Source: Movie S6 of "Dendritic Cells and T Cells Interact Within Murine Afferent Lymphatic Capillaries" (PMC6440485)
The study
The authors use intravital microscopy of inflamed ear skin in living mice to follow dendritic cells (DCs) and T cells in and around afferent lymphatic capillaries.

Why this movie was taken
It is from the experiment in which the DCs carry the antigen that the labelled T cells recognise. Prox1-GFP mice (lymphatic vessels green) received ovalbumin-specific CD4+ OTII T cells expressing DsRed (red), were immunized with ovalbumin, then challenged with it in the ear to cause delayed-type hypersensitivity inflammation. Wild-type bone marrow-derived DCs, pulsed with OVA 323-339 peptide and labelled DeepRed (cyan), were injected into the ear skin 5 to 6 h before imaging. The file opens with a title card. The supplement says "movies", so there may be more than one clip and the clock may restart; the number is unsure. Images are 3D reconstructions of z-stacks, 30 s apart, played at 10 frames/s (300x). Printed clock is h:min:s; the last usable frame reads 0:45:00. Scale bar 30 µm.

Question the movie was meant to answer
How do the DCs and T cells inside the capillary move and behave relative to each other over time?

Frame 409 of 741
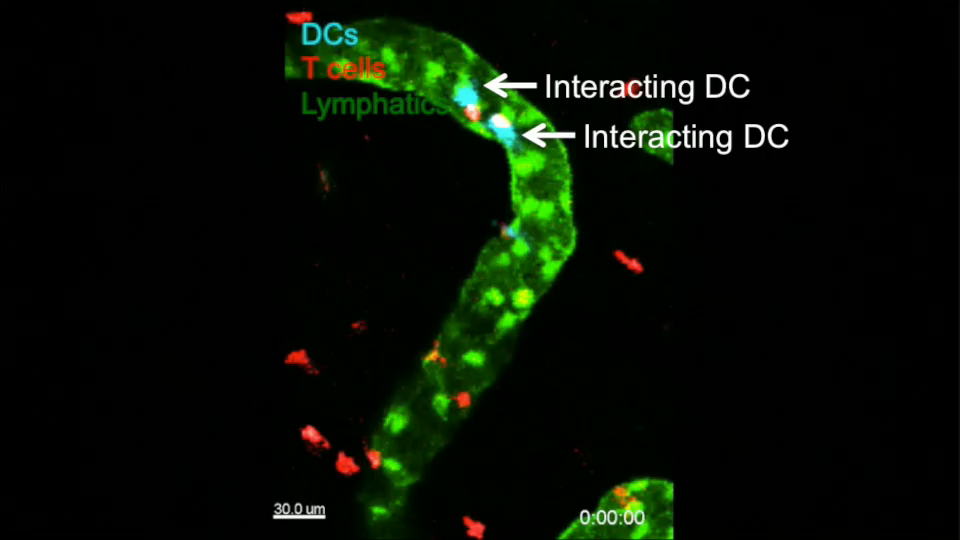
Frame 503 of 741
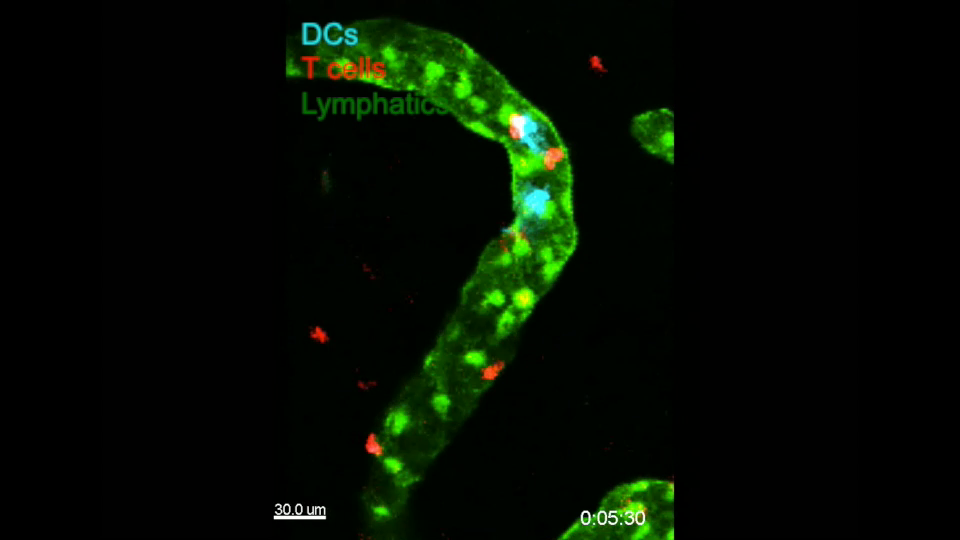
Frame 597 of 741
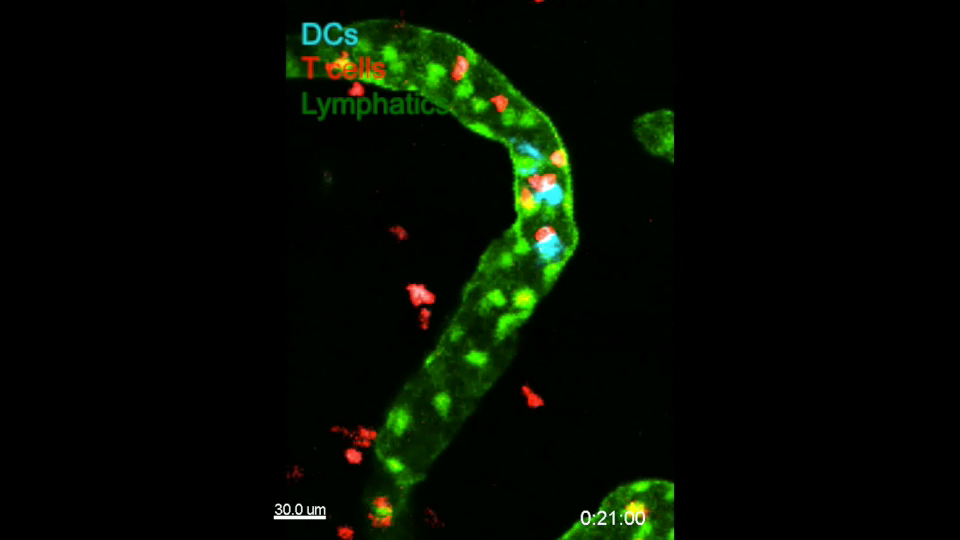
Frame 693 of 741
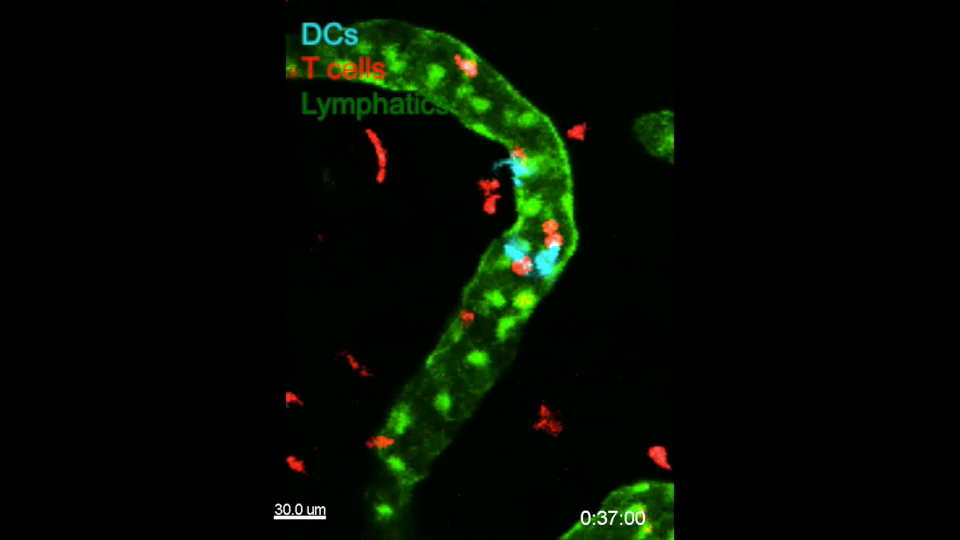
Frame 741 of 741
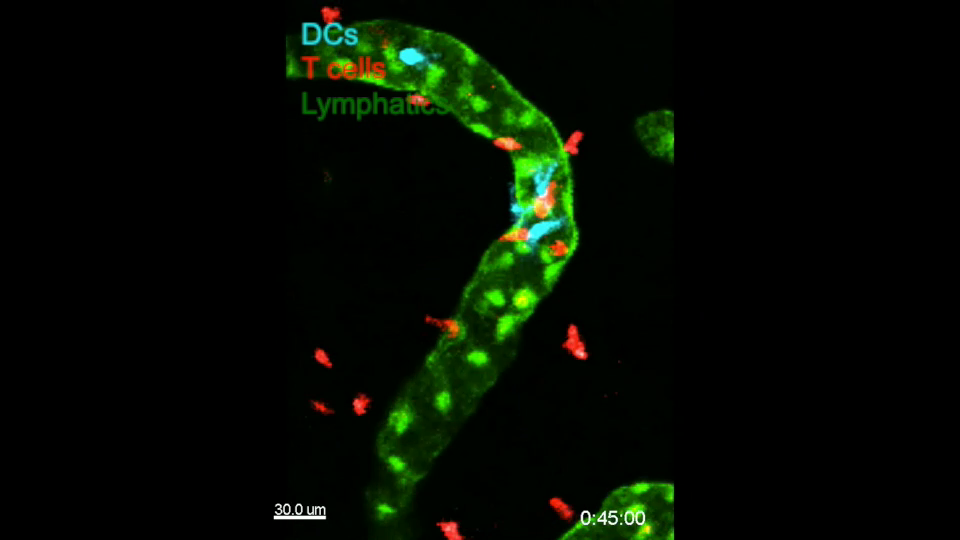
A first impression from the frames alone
The DC at the wall may be two different DCs: one that entered the lumen and one that later left it. My notes treated the wall DC as a single cell. At 13.5 to 17 min DeepRed signal sits at the notch beside two lumenal DCs. By 20.5 min the notch looks empty and three bodies lie within the outline. The topmost then thins along the inner wall, has signal outside the outline by 31 min, and lies mostly outside by 41.5 min. By nearest position (inference), the notch DC could have become the lower lumenal DC, and the original upper DC could be the one that moved outward. That would be entry followed by exit of another DC. DC entry is well known, whereas exit back to tissue from a capillary would be unusual. A single DC crawling along the outer surface remains possible.

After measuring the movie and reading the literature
Suspected dendritic cell exit not supported
In one clip, a dim dendritic cell at the wall of a skin lymphatic is more likely a single cell moving along or in the wall than one cell entering and another leaving, but the flattened movie cannot settle it.

The two tests that would decide this, depth slices and 3D identity tracks, cannot be run on a flattened movie. What follows concerns one wall cell and two lumenal dendritic cells (DCs) in one clip.

The first reader suspected that a DC at a notch entered a lymphatic capillary and that a different, lumenal DC later left. DC entry is routine; exit to tissue would contradict the source paper.

The bodies are real. The clip has 92 distinct, registered images. DeepRed signal protrudes at the notch at about 12-15 min, none is outside at 20 min when three bodies lie within the outline, and the top one later thins along the inner wall to lie 78-90% outside at frames 723-729.

The exchange of identities is not supported. A dim third body is at the notch from the first image. Before the bodies merge, top and middle carry 139-161k and 60-72k summed blue; afterwards the dim top body carries 47-67k and the middle one 137-147k. A swap needs two opposite changes of more than two-fold within about two minutes. Neither of the two lumenal DCs tracked afterwards changed by more than 0.60 log2 in that time. By eye, the upper DC's fringe and T cell lead into the later bright mass. The wall cell finally moves back down the outer face towards the notch. One cell moving along or in the wall explains this most simply, at about 65-70%.

Several results go the other way. Position alone favours the swap. The third body's own flux varies about two-fold within minutes and late on approaches the lumenal values, so brightness is supportive, not decisive. Saturation compresses the bright cells' changes. The middle body is briefly part-saturated. In Movie S7 a DC labelled as entering turns from dim to saturated. The dim body lies within the outline for about 14 minutes, as a lumenal cell would. DCs merge in two intervals, not one.

None of five other movies showed a DC exit, but these were sampled by eye, not tracked. In Movie S5, dim DCs overlap the vessel outline in projection, which shows how overlap can mislead.

The paper states that DC exit was never observed and plots zero for endogenous DCs; Figure 3 shows this experiment but not this cell. A review repeats the rule. I put a true exit, by either cell, at about 12%. Cause and mechanism are untested.

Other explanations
1. Swap as proposed (about 10%). For: nearest position; S7 brightening; variable flux of the third body. Against: paired opposite flux changes at the step; fringe and T-cell continuity. The sub-claim that the notch DC became the LOWER lumenal DC is less likely: a lower bright body of 113-132k is separate from the small middle body through frames 575-593.

2. One third DC that truly enters and leaves the lumen (about 7%). For: about 14 min within the outline, then out. Against: no rounding as in the S7 entry and no clear squeezed crossing seen. Neither excludes it without z.

3. DC lodged in the wall (about 20%, counted within the best reading). For: part outside, part over the vessel at frames 699-719 and 741. Against: it also travels along the upper wall.

4. Different extravascular DCs, each seen for part of the time (about 10%). For: merged gaps at 513-537 and 581-587. Against: no second dim body is seen alongside it.

5. A fragment or process of a lumenal DC (about 5%). Against: present before the two bright DCs arrive.

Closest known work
Nearest opened: PMC6440485 (source; passages, Figures 3 and 4, supplement text). Same setup; states that DC exit was never observed. Left as new: only an unannotated wall DC in clip 2, whose identity and side are unresolved; no new finding is claimed.
PMC8161367 (review, passages opened): leukocytes approach capillaries by migrating through the matrix; only T cells, not DCs, occasionally exit. Same rule, no such case.
PMC11294460 (abstract; opened in a check, where matches were only references): DCs enter at multicellular junctions; about entry, not exit.
PMC8008951 and PMC6901223 (abstracts only): DC docking before lymphatic entry; in vitro DC reverse transmigration into blood.
5 title/abstract searches gave no report of DC exit from a lymphatic capillary to tissue; a limited search.

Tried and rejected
Nearest-neighbour linking favours the swap; not accepted alone because the bodies are merged at 581-587.
Brightness as a fixed identity tag: rejected. S7 shows brightening on entry, and the third body's own flux varies about 2-fold.
Automated S7 flux failed as a control: the entering DC merged with its neighbour, so only the visual change is used.
Scale-bar detection failed, so distances are in pixels.
No drift, splice or duplicate problem explains the finding.
Not possible here: z-slices, 3D tracks, basement-membrane label, photoconversion; no calls remain to track DCs in the other movies.

